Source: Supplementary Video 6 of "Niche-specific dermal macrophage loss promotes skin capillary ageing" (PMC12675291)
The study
The authors use intravital two-photon microscopy to image the hind paw (plantar) skin of live, anaesthetised mice, and ask how resident macrophages of the upper dermis relate to the superficial capillaries, in normal ageing and after injury.

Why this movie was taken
It is part of the description of the laser-clot model, in which a focused 940 nm laser (about 1 s) is used to stop blood flow in a single capillary segment. Mice are Csf1r-GFP; R26-mTmG. Green: macrophages (Csf1r-GFP). Red: cell membranes (tdTomato from mTmG), outlining the capillaries. White: most likely red blood cells, seen without a label by third harmonic generation, as in the paper's related images. The yellow arrowhead marks the clot site. Single panel. The first frame is labelled "Laser-induced clot" and the last "70 min"; the paper gives 5-10 min intervals for time-lapse recordings generally. Scale bar 50 µm. Mouse age is not given for this movie.

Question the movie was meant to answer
What, if anything, do macrophages near a capillary do in the period after a clot is made in it?

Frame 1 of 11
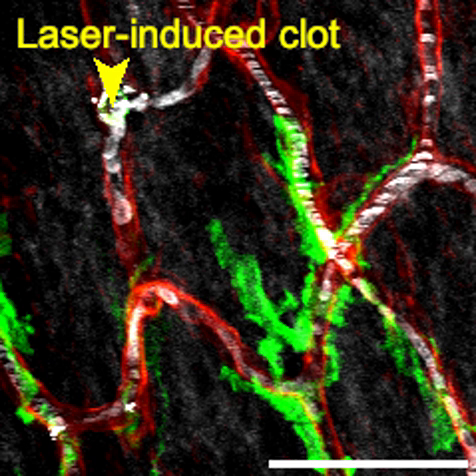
The superficial capillary network of the upper dermis carries red cells single file through endothelial tubes, which membrane tdTomato outlines here. Resident Csf1r-GFP macrophages live beside these tubes. Such cells clear debris and sample their surroundings, and the experiment asks whether they also respond when a nearby capillary loses flow.

Flow has just been stopped in one segment. At the clot, packed material is bright in several channels, probably coagulated blood and heat-damaged tissue, so the GFP-channel signal there need not be a macrophage. Below it, red cells sit as separate, rounded bodies with a cell-poor stretch beyond, as expected of stalled blood. In the neighbouring capillaries, by contrast, red cells appear as fine stripes, because they move while the laser scans them, so perfusion there continues.

Macrophages are unevenly distributed. Several lie stretched along the perfused capillaries and their branch points, whereas the clotted segment has no clear macrophage body along it, only faint processes near its lower end. One macrophage, anchored near a branch point, already extends a thick arm into the tissue between the vessels, its tip roughly 40 µm from the clot. This is the starting position, so the arm cannot yet be called a response to the injury.

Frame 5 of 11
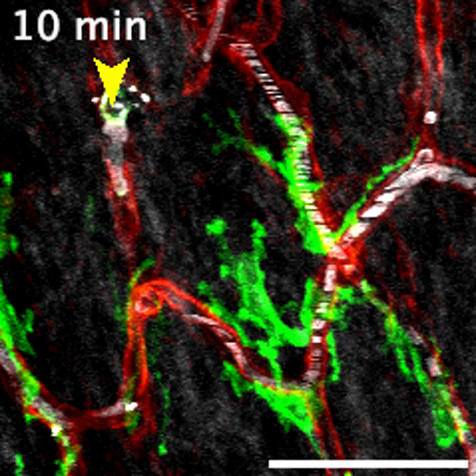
Within 10 minutes of the clot, the nearby macrophages are remodelling their processes while their main bodies stay in place. The macrophage on the perfused capillary facing the clot has turned a short spur into a branched process, its tip now roughly 20-25 µm from the clot. The branch-point macrophage has split its thick arm into two knob-ended branches without much net advance, but a new process, its own or a neighbour's, runs along the lower capillary toward the clotted segment. A faint trace of Csf1r-GFP also appears on the opposite flank of that segment. Such fast extension without migration probably reflects local actin assembly. In brain, microglial processes converge on a focal laser injury partly through P2Y12, a receptor that responds to ATP (PMC7769883). Heat injury and lost flow remain possible triggers here, and routine probing is not excluded.

The segment remains blocked, with its red cells packed closer to the clot. The side limb has lost its blood column and shows no continuous wall in its place, suggesting collapse or damage. The vessel that continues from the segment's lower end has also emptied, although its wall is still in view, so the loss of red cells extends beyond the clotted stretch. Striped red cells show that other neighbouring capillaries still flow.

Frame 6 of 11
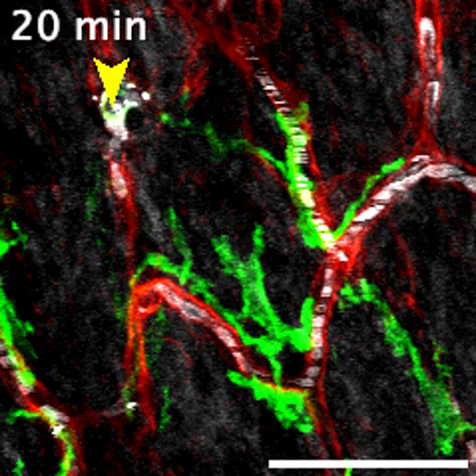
The nearest macrophages are now reaching toward the injury in a directed way, which makes routine probing a weaker explanation. The macrophage on the perfused capillary facing the clot has converted its branched process into one long, thin process that advanced roughly 10 µm in 10 minutes, leaving its tip about 10-12 µm from the clot. Its body stays on its own vessel, so the cell is extending rather than migrating.

Along the lower capillary, the earlier faint process is now a nearly continuous strand reaching the base of the clotted segment, with a new side branch pointing up toward the clot. On the other flank of that segment, the faint Csf1r-GFP trace has also lengthened toward the clot, so a further process or cell may be joining. The thick arm does not advance. Beyond the branch point, several macrophage processes disappear, but the wall and blood of the capillary there fade with them, so this is mostly a change of focal plane rather than retraction.

Red cells still sit trapped below the clot, so the segment remains blocked. A local damage cue would fit this convergence, but lost flow could too.

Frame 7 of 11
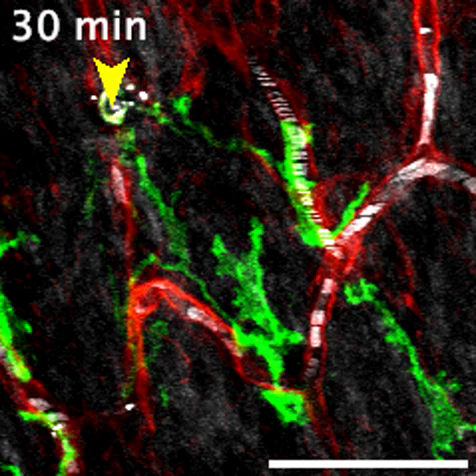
The macrophages have now reached the injury from two sides. On the lower-capillary side, the side branch lengthened by roughly 15-20 µm in 10 minutes, faster than before. It now runs beside the blocked segment, with a patch of Csf1r-GFP just beneath the clot. As it grew, its base broadened while the strand along the capillary thinned to a thread, so cytoplasm is probably flowing into the leading branch. Whether the thread joins it to the branch-point macrophage or to another cell is unclear.

From the opposite side, the long process of the macrophage on the flowing capillary now ends at or very near the clot edge and carries a new knob close behind.

Meanwhile, the branch-point macrophage has pulled back the arm that touched its perfused capillary, and two other processes pointing away from the clot have shortened. The macrophage body just below the branch point has lost about a third of its visible area in 10 minutes. All this fits the idea that cells redeploy membrane and actin toward the damage.

The packed blood immediately below the clot has disappeared from the place where the new Csf1r-GFP patch lies. Clearance, break-up or displacement could explain this, and uptake is not shown. Red cells farther down remain trapped, so contact has not restored flow.

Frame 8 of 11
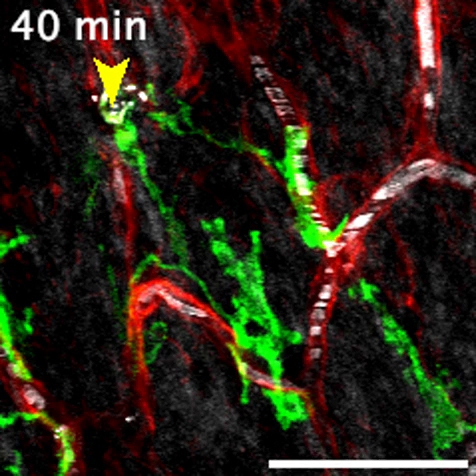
The macrophages are shifting from reaching the injury to consolidating contact there. On the lower-capillary side, the patch just beneath the clot has become a bright, rounded bulb while the process behind it has thinned, so cytoplasm is probably still moving into the tip. From the other side, the flowing-capillary macrophage has spread the knob near its tip into a small branched ending, perhaps to engage debris; uptake is not shown. Its rear spur has meanwhile shortened by about 10 µm, again consistent with redeployment, while its body remains on the perfused vessel. On the other flank of the blocked segment, the faint Csf1r-GFP has spread to about 5-10 µm from the clot edge, a likely third approach.

The branch-point macrophage responds less uniformly. One arm branch advances roughly 5 µm and forks, still nearly 40 µm from the clot, but a new thin process crosses the lower capillary away from it. Not all remodelling is therefore aimed at the injury.

Red cells are back in a stretch of that lower capillary that looked empty at 20 and 30 minutes but held cells earlier. Such single snapshots show that cells come and go there, not that flow has changed. A fading remnant of trapped blood persists below the clot.

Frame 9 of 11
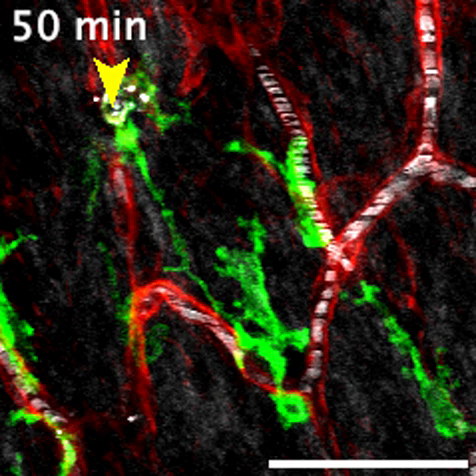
Macrophage material now surrounds more of the clot, but its link to the flowing-capillary macrophage has been lost or has thinned beyond detection. The distal ending stays at the injury while roughly 10-12 µm of the connecting process disappears, leaving a knob-ended stub on the cell. The process may have snapped, leaving a fragment behind, or an invisible thread may persist; shedding is not proven. New Csf1r-GFP signal along the clot's far side suggests that the ending is spreading, perhaps to enclose debris, though another cell could contribute. This cell also withdraws its short spur at the capillary junction and draws in the end of its body farthest from that junction by about 4 µm, so it now lies along less of its own vessel.

The lower-capillary bulb holds its contact through a thinner, beaded process, and the strand that had linked this process to the base of the clotted segment has shrunk to a twig. The branch-point macrophage retracts the arm tip that had just advanced by about 7 µm, and its process across the capillary vanishes, so both look like transient probing.

In the lower capillary, red cells occupy the half nearer the clotted segment and have gone again from the stretch next to the branch point. This shifting content says little about flow strength. The clotted segment shows no reperfusion.

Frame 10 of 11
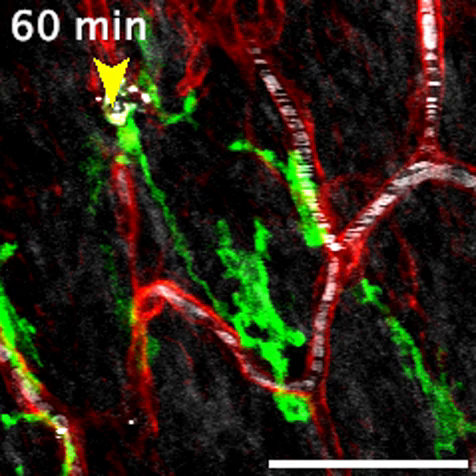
Macrophage contact with the clot persists and now extends past it. The separated ending still hugs the injury, ending in a rounded tip, and roughly 10 µm still separates it from the stub on the flowing-capillary macrophage. The Csf1r-GFP signal on the clot's far side has lengthened by about 11 µm, away from both responders. Signal appeared beside the clot first and only then farther out, which fits outgrowth from material already at the clot. Another macrophage extending toward it or rising into focus could also own this material, so its source is unsettled.

The lower-capillary bulb stays in place while its process straightens and loses its side twig, perhaps because it is under tension.

The flowing-capillary macrophage draws in its body by a further 4 µm or so, uncovering more of a vessel that still carries striped red cells.

The branch-point macrophage re-extends one arm tip by about 7 µm, still about 40 µm from the clot, and lifts its foot off the lower capillary, so it keeps probing.

Red cells have returned to the stretch of that capillary nearest the branch point, continuing the coming and going seen before. Below the clot the trapped blood has faded to a faint remnant, with no sign of renewed flow.

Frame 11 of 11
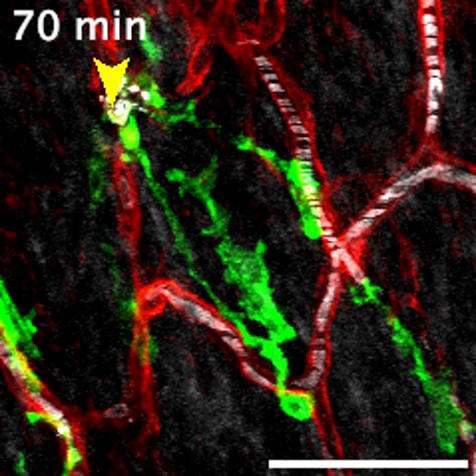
The branch-point macrophage now commits a second arm toward the injury. After an hour without net advance, the arm nearer the clot extends roughly 18 µm in 10 minutes, halving its distance to about 20 µm, and forks at its tip. Its sister arm shortens by about 5 µm, as if one leading edge is winning the cell's membrane and actin. The probing I described earlier may therefore have preceded directed growth. The strand feeding the bulb beneath the clot now joins this cell more clearly, so one anchored macrophage probably sends both processes.

On the other side, the separated ending puts out a faint twig toward the stub, narrowing the gap to about 3-6 µm, so a thin, undetected connection remains possible.

In the clotted segment, the trapped blood has faded almost to the level of the surrounding tissue while the wall stays in view. No moving blood has replaced it at 70 minutes, so the cells have broken down, been cleared or drained, but macrophage contact has not reopened the vessel. The branch leading away from the perfused junction shows blood again. It also held blood at 0 and 10 minutes before its wall and contents left the focal plane, so its return is not evidence of rerouted flow.

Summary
Resident Csf1r-GFP macrophages sit along superficial dermal capillaries and can extend processes into the surrounding tissue. When the laser stops flow in one segment (0 min), its red cells stall, while striped, moving cells show that neighbouring vessels still flow. By 10 min the side limb and the vessel continuing from the segment's lower end have lost their blood columns, and the nearest macrophages are remodelling. By 20 min the macrophage on the flowing capillary sends a long, thin process toward the clot, and a second process climbs from the lower capillary. Both reach the injury by about 30 min, when packed blood disappears from just below the clot. Fainter Csf1r-GFP also builds up on the segment's other flank from 10 min onward. At 40 min the lower process ends in a bulb under the clot and the other has branched. At 50 min that ending looks separated from its cell, and Csf1r-GFP covers more of the clot, spreading past it by 60 min. Between 60 and 70 min the thick arm, after stalling, advances about 18 µm. Trapped blood fades away, but no flow returns.

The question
Yes: nearby macrophages extend processes to the clot from at least two sides, probably three, within about 30-40 min and keep contact until 70 min, while their anchored parts largely stay on their own vessels. The frames at 20, 30 and 40 min show this best, with enlarged contact at 50 min and a further arm at 70 min. This movie has no pre-injury baseline, but in the study's time-lapses of uninjured skin (Supplementary Videos 3 and 5) macrophages keep nearly the same outline over 50 to 130 min, so routine probing is unlikely to explain the convergence. Those are other fields, and one uses another reporter, so they are not a matched sham. The movie cannot separate heat damage from lost flow as the trigger. Red-cell content of single capillaries varies between frames in uninjured skin too, so rerouted or stronger flow cannot be read here. Uptake of debris is not shown, and reperfusion does not occur within 70 min, so neither repair nor its failure can be judged.

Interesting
1. The responding macrophage on the flowing capillary covers less of that vessel, from roughly 39 µm at 0 min to about 21 µm at 70 min. The loss is nearly steady, mostly at the end away from the junction, and it also withdraws its spur. Reaching a damaged vessel may cost coverage of a healthy one. I am fairly sure of the shortening, since the blood in the uncovered stretch stays visible, and less sure of the cause. Test: measure coverage in full z-stacks against sham-lasered tissue.

2. That macrophage's ending appears cut off from 50 min yet persists and changes shape, and at 70 min the gap narrows. It could be a fragment, another cell's process, or joined by an undetected thread. Confidence is low. Test: faster, deeper stacks with multicolour or photoconvertible macrophages.

3. Just below the branch point, a macrophage body retracts and rounds, mostly between 10 and 30 min, when its visible area falls by about half, around a GFP-poor centre that is already faintly visible by 20 min. This coincides with the first processes reaching the clot. It may be supplying cytoplasm, and the centre could be a nucleus or vacuole. The shape change is clear; the meaning is a guess, and focus drift may add to it. Test: add nuclear and lysosomal labels and track cell volume.

